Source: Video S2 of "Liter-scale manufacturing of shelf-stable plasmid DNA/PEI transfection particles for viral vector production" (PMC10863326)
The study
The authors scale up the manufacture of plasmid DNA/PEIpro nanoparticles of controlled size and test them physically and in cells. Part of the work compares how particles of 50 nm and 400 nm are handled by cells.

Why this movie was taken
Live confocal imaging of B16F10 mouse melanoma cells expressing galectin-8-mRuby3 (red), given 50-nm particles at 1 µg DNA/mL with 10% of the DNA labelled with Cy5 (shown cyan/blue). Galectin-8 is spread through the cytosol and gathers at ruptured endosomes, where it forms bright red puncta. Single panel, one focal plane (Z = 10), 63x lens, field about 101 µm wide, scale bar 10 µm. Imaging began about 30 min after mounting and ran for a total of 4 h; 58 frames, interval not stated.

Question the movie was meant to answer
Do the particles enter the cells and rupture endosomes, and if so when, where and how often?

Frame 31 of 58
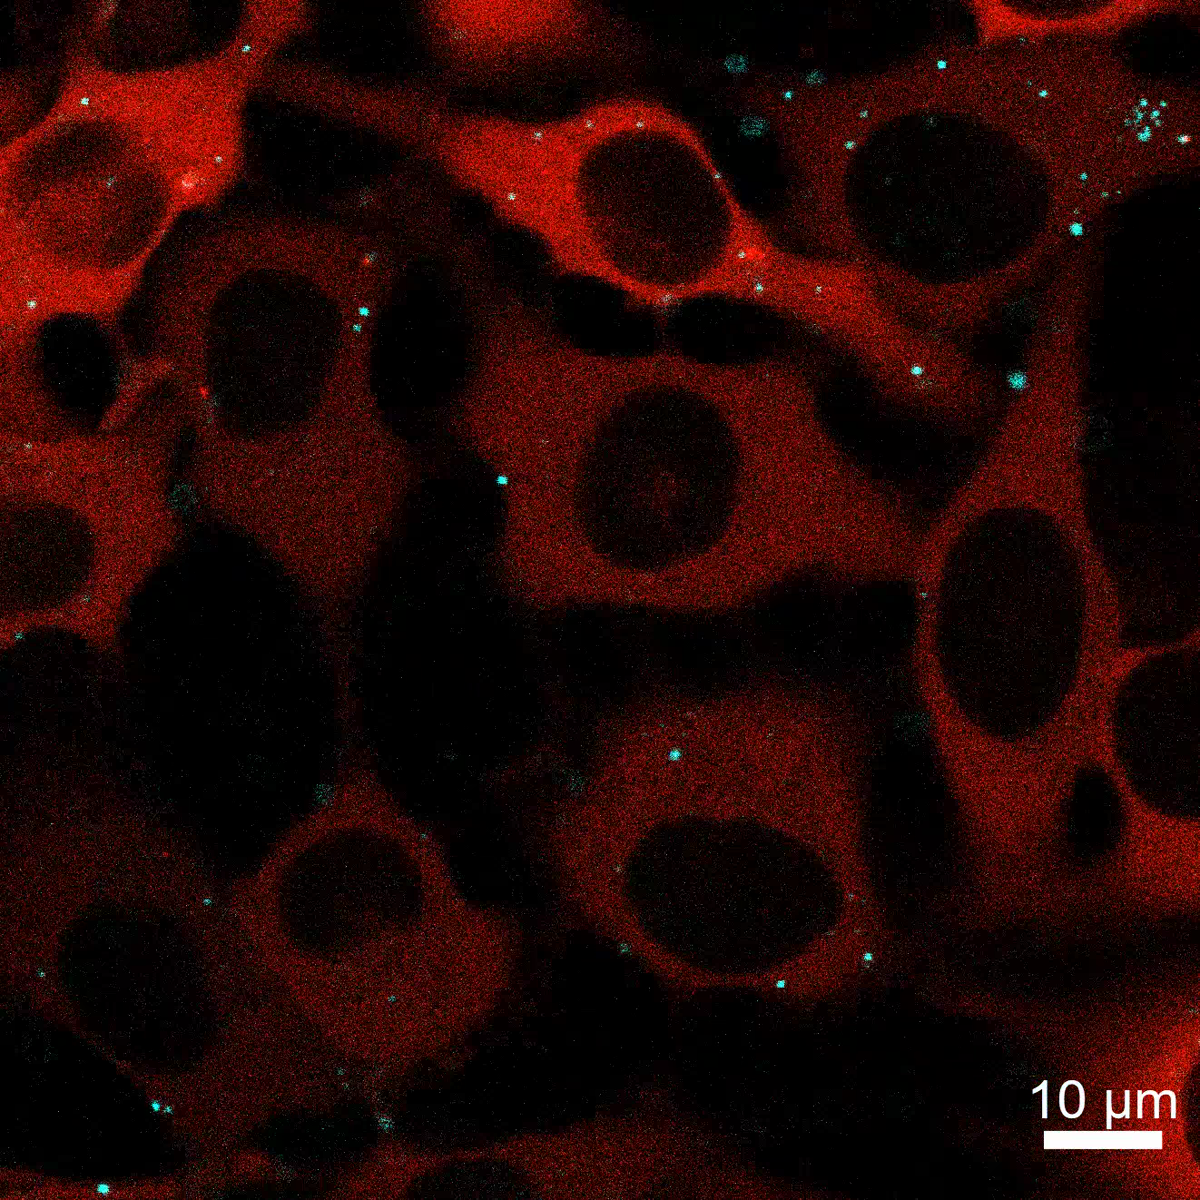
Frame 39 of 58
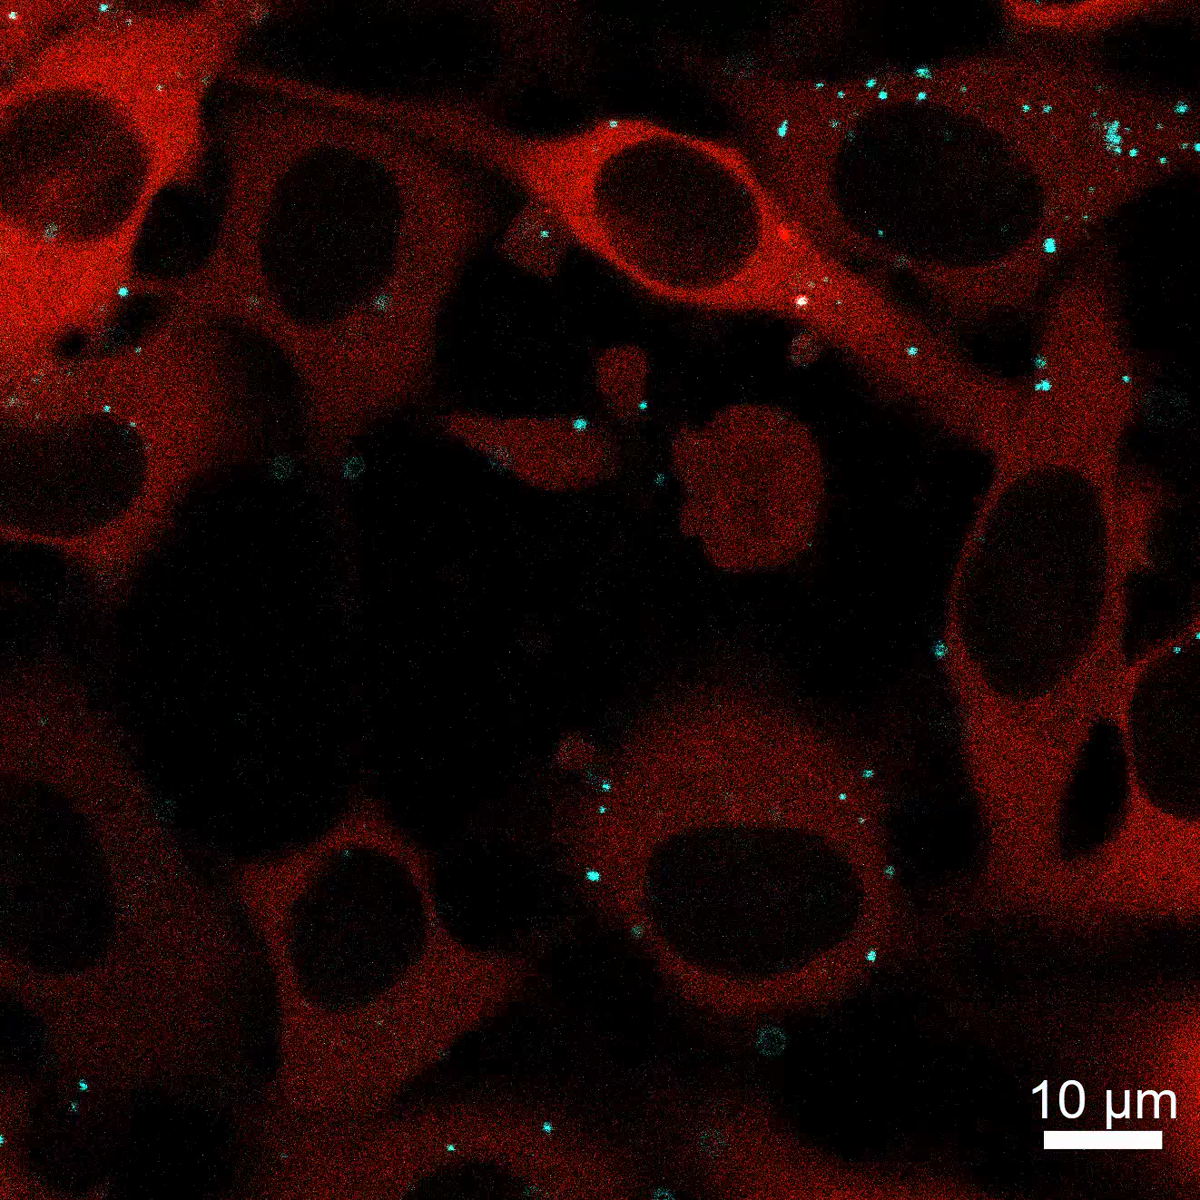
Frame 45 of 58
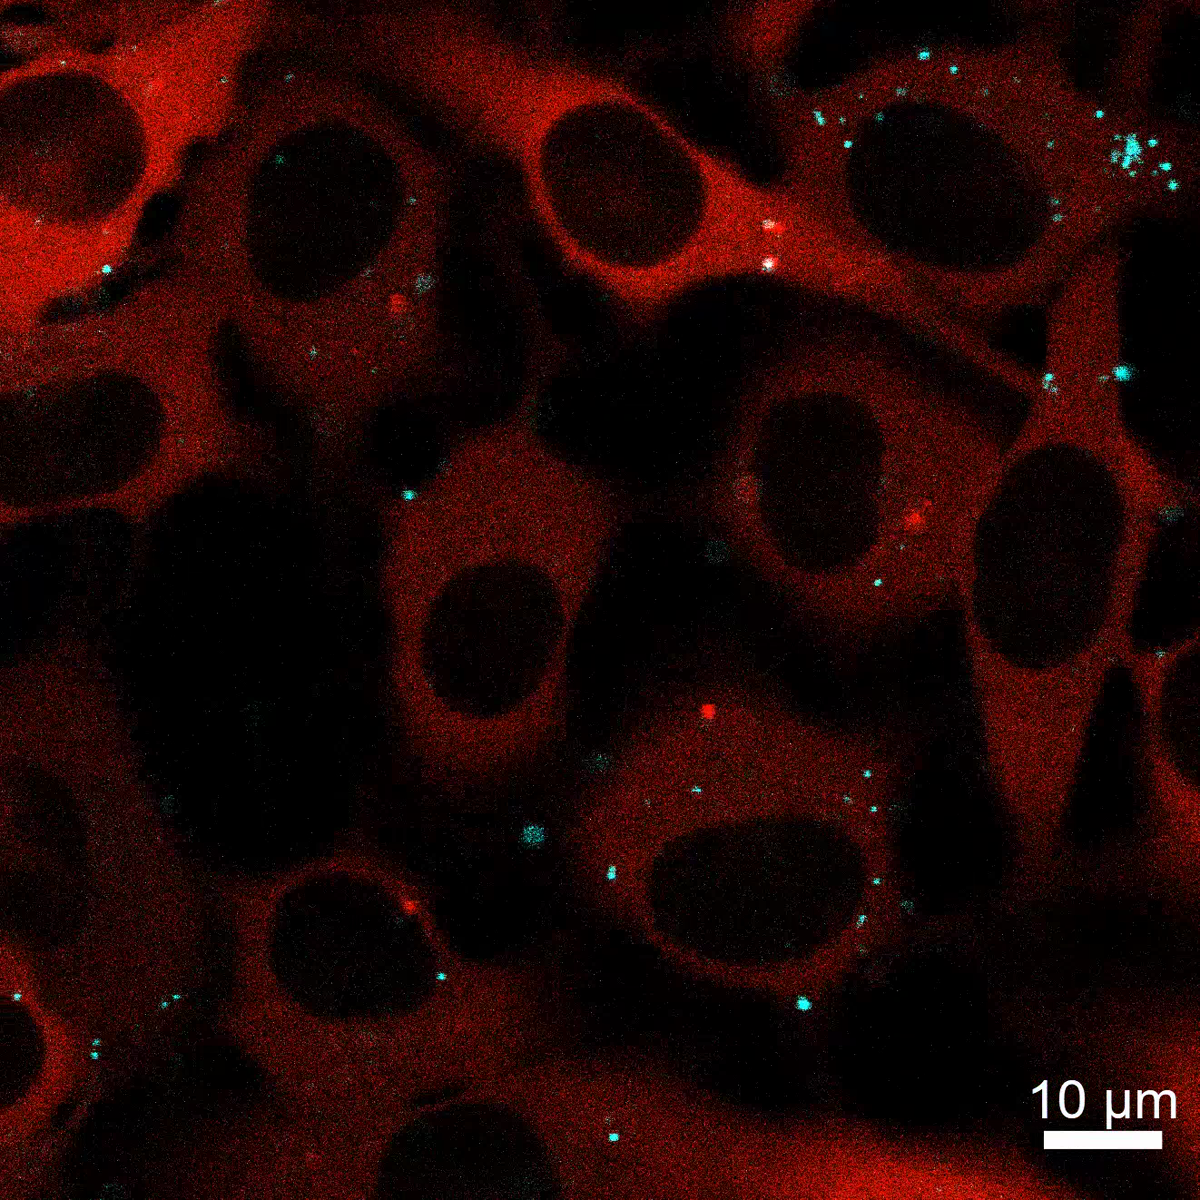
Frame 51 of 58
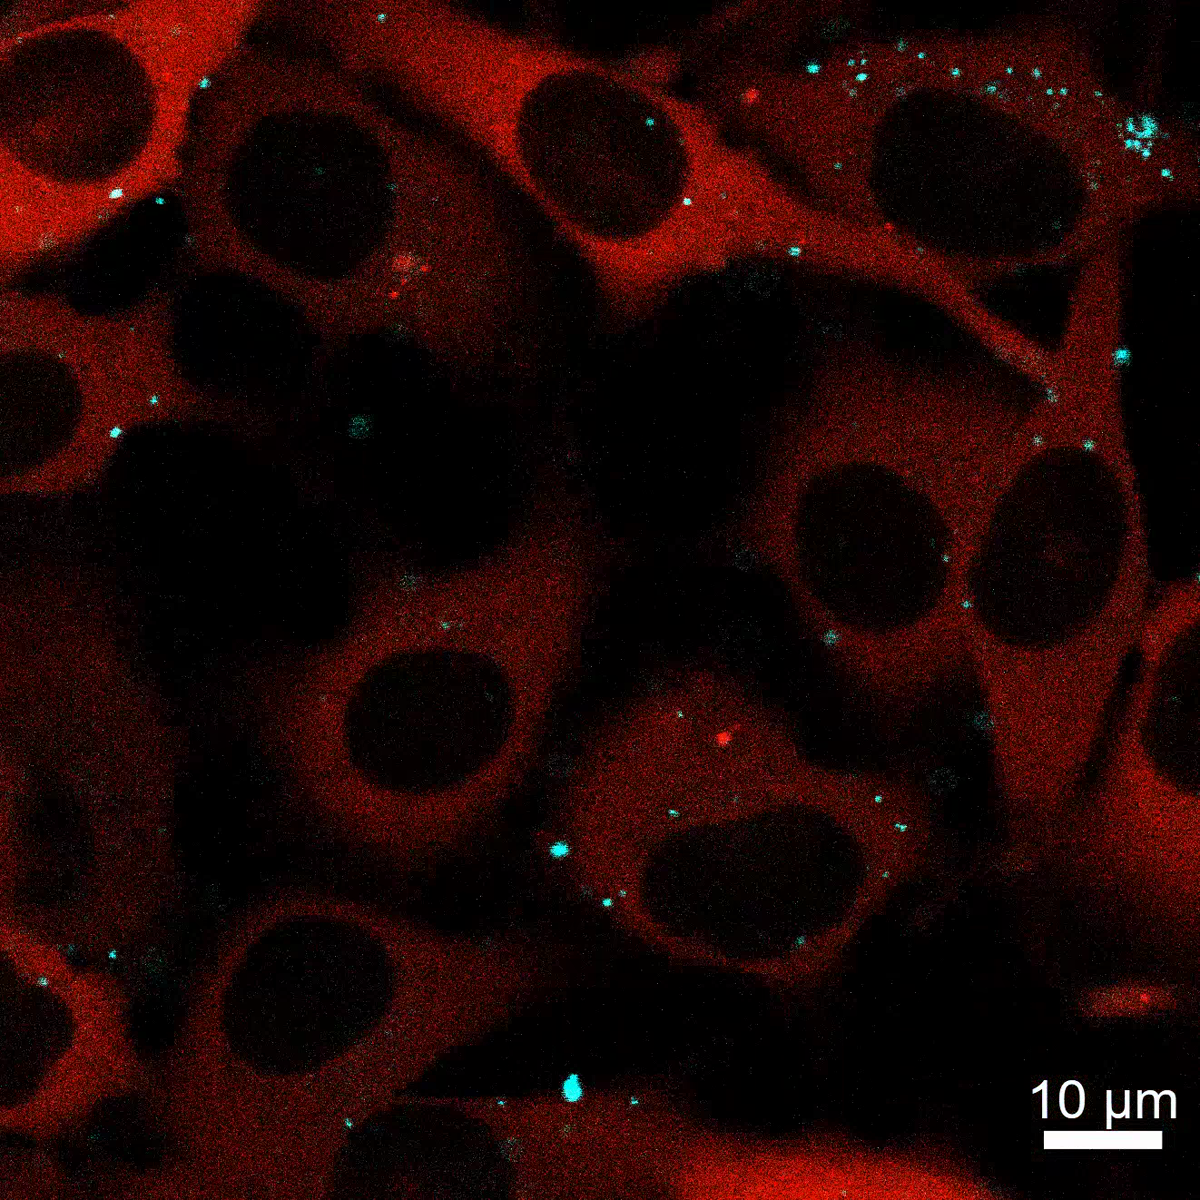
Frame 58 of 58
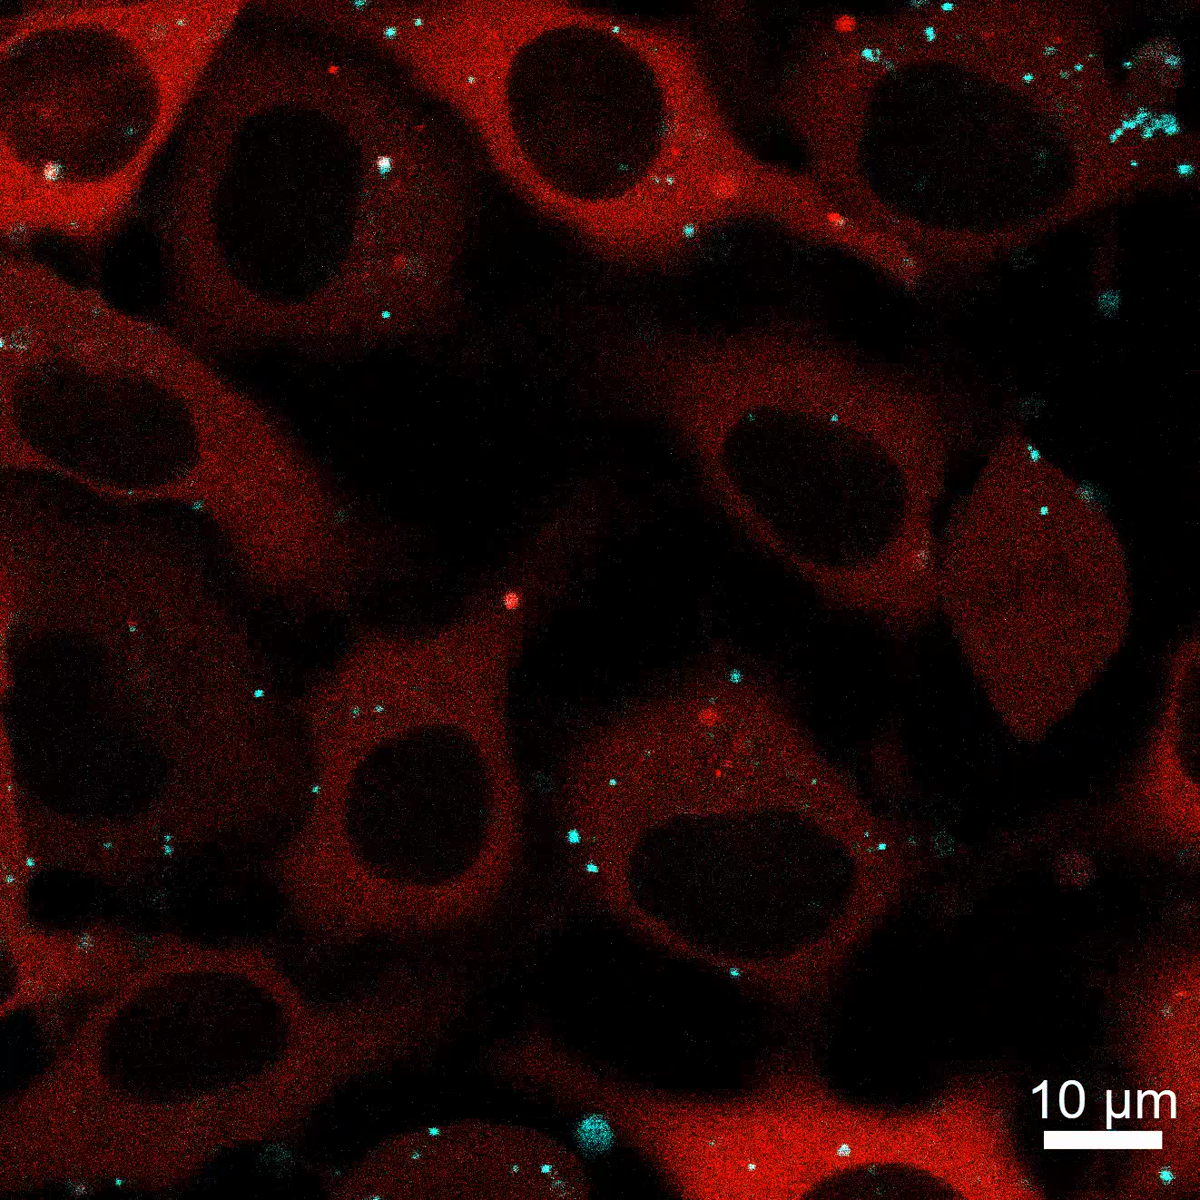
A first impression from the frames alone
A Cy5-DNA spot stays over the nucleus of a recently divided cell. Seen: a small Cy5 spot lies inside the dark, galectin-8-excluding nuclear outline in frames 45, 48, 49 and 51, shifting only a few micrometres relative to it. In frame 46 a brighter spot sits at the same side of the nuclear edge, so linking it to the others is uncertain. No galectin-8 coat is evident on it. Known: nuclear entry is the aim of plasmid delivery and is helped by envelope breakdown in mitosis; this cell divided about 20 frames earlier. Inference: the DNA could be inside the nucleus, in a groove of the envelope, or on the membrane above or below it. The notes do not discuss this spot.

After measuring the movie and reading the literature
DNA spot drifts across a nucleus, probably outside
One labelled DNA particle that seems to sit in the nucleus of a recently divided cell is a real spot, but it first shows clearly at the nuclear edge over an hour after division, slides inward and fades; dimmer spots also cross the nucleus of a cell that never divided, so it more likely lies on the outside of the nucleus, although its height was not measured.

Whether this DNA is inside or outside the nucleus cannot be settled: the needed test, axial sections, is not available for this movie. What follows weighs one spot in one of four daughter cells.

The still frames show a cyan spot inside the dark area that galectin-8 does not enter, in a cell that divided about 20 frames earlier. Fig. 2G confirms the 50-nm movie. The spot is real and far above noise in frames 47-49. It does not stay put: in the frame of the nucleus it moves about 4.5 um inward by frame 51, loses about 90% of its light, and is gone by frame 52. The brightest spot of the series, in frame 46, lies on the nuclear edge. Frames 45, 50 and 51 are linked to it only tentatively.

In the hour after division the nucleus was free of spots in 15 of 16 frames; one faint one lay 0.4 um from its edge. So it does not look like DNA wrapped up as the envelope re-formed. A particle moving over or under the domed nucleus would be in focus at the margin and fade inward. Ninety-five other detections over nuclei show the same fall of brightness with depth, and field-wide brightness is steady.

The first reader named spots over undivided nuclei as a refuting test. They occur: 2 of 4 tracked undivided cells and 2 of 4 daughters have spots more than 1 um inside the outline; the upper-right undivided cell has 0.21 per nucleus-frame against 0.22 for this daughter. Cy5 also overlies nuclei in both 400-nm movies.

Some results go against this reading. The spot is an outlier: beyond 0.7 um depth, 3 of 8 detections in this cell exceed amplitude 60, and 0 of 55 elsewhere do. Its width does not grow as it fades, its own depth trend is not significant, and no cytoplasm was seen around it. Red under it matches display overlap, so a galectin-8 coat is not shown, and nuclear Cy5 does not rise afterwards.

The paper counts uptake and rupture and, in passages read, is silent on nuclear location; Fig. 2F shows particles over nuclei in stacked images. Nuclear entry of plasmid after mitosis, with PEI too, is published with better evidence.

Conclusion: a real, moving particle, more likely outside the nucleus (about 78%) than inside (about 12%). The authors' own z stacks would decide. Nothing new is shown and interest is low.

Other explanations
1) Particle inside the nucleus (about 12%). For: dark nuclear pixels up to 4.7 um from the edge, brightest of all such spots (3 of 8 against 0 of 55 above amplitude 60). Against: nothing inside it for most of the hour after division, first clear at the edge, moves several um and fades, undivided cell shows dimmer spots. Not excluded. 
2) Envelope fold holding a particle (about 6%). For: entry from the edge. Against: no red channel beyond display overlap; a narrow fold would be missed. 
3) Dissolution with DNA release in the nucleus (about 1%). Against: mean nuclear Cy5 does not rise (1.7-2.0 at f45-51, 1.2-1.7 at f52-58), but sensitivity to diluted DNA was not calibrated. 
4) Different particles linked by eye (about 3% for f47-49; substantial for f45 and f50-51). 
5) Noise or compression: rejected for f46-49 by amplitude.

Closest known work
Nearest opened: PMC11969153 (passages): live confocal of rhodamine plasmid with PEI, none in nuclei before division and spots in both daughter nuclei after. Same: PEI, live imaging, division. Differs: here the spot appears at the edge of one daughter nucleus over an hour later. 
PMC8776997 (passages): plasmid enters as the envelope re-forms at telophase, interphase envelope blocks; tested with LacI/lacO, RFP expression and EM. 
PMC10559310 (passages): most plasmid stays cytoplasmic; nuclear foci can be expelled within about 1 h. 
PMC4579783, PMC5362417 (abstracts only): envelope-associated endosomes with other cargo. PMC5705778 (abstract only): review of plasmid transport. 
Left as new: nothing demonstrated.

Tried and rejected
Noise: rejected by amplitude. Field-wide bleaching or display change: rejected. Galectin-8 around the spot: red excess matches display overlap, 33 calibrators but only 6 bright ones. Enrichment after division: not found by cell (2 of 4 against 2 of 4), too few cells to exclude it. Brightness of the spot matched by undivided controls: NOT matched. Broadening on fading: not seen. Diffuse release: no rise. A check gave no output, redone in a check, whose Video S3 part stopped at frame 32 and was completed by sampling in a check. Segmentation misses some nuclei and includes false regions; regions under 6000 px were dropped for the main movie but not for Video S3.

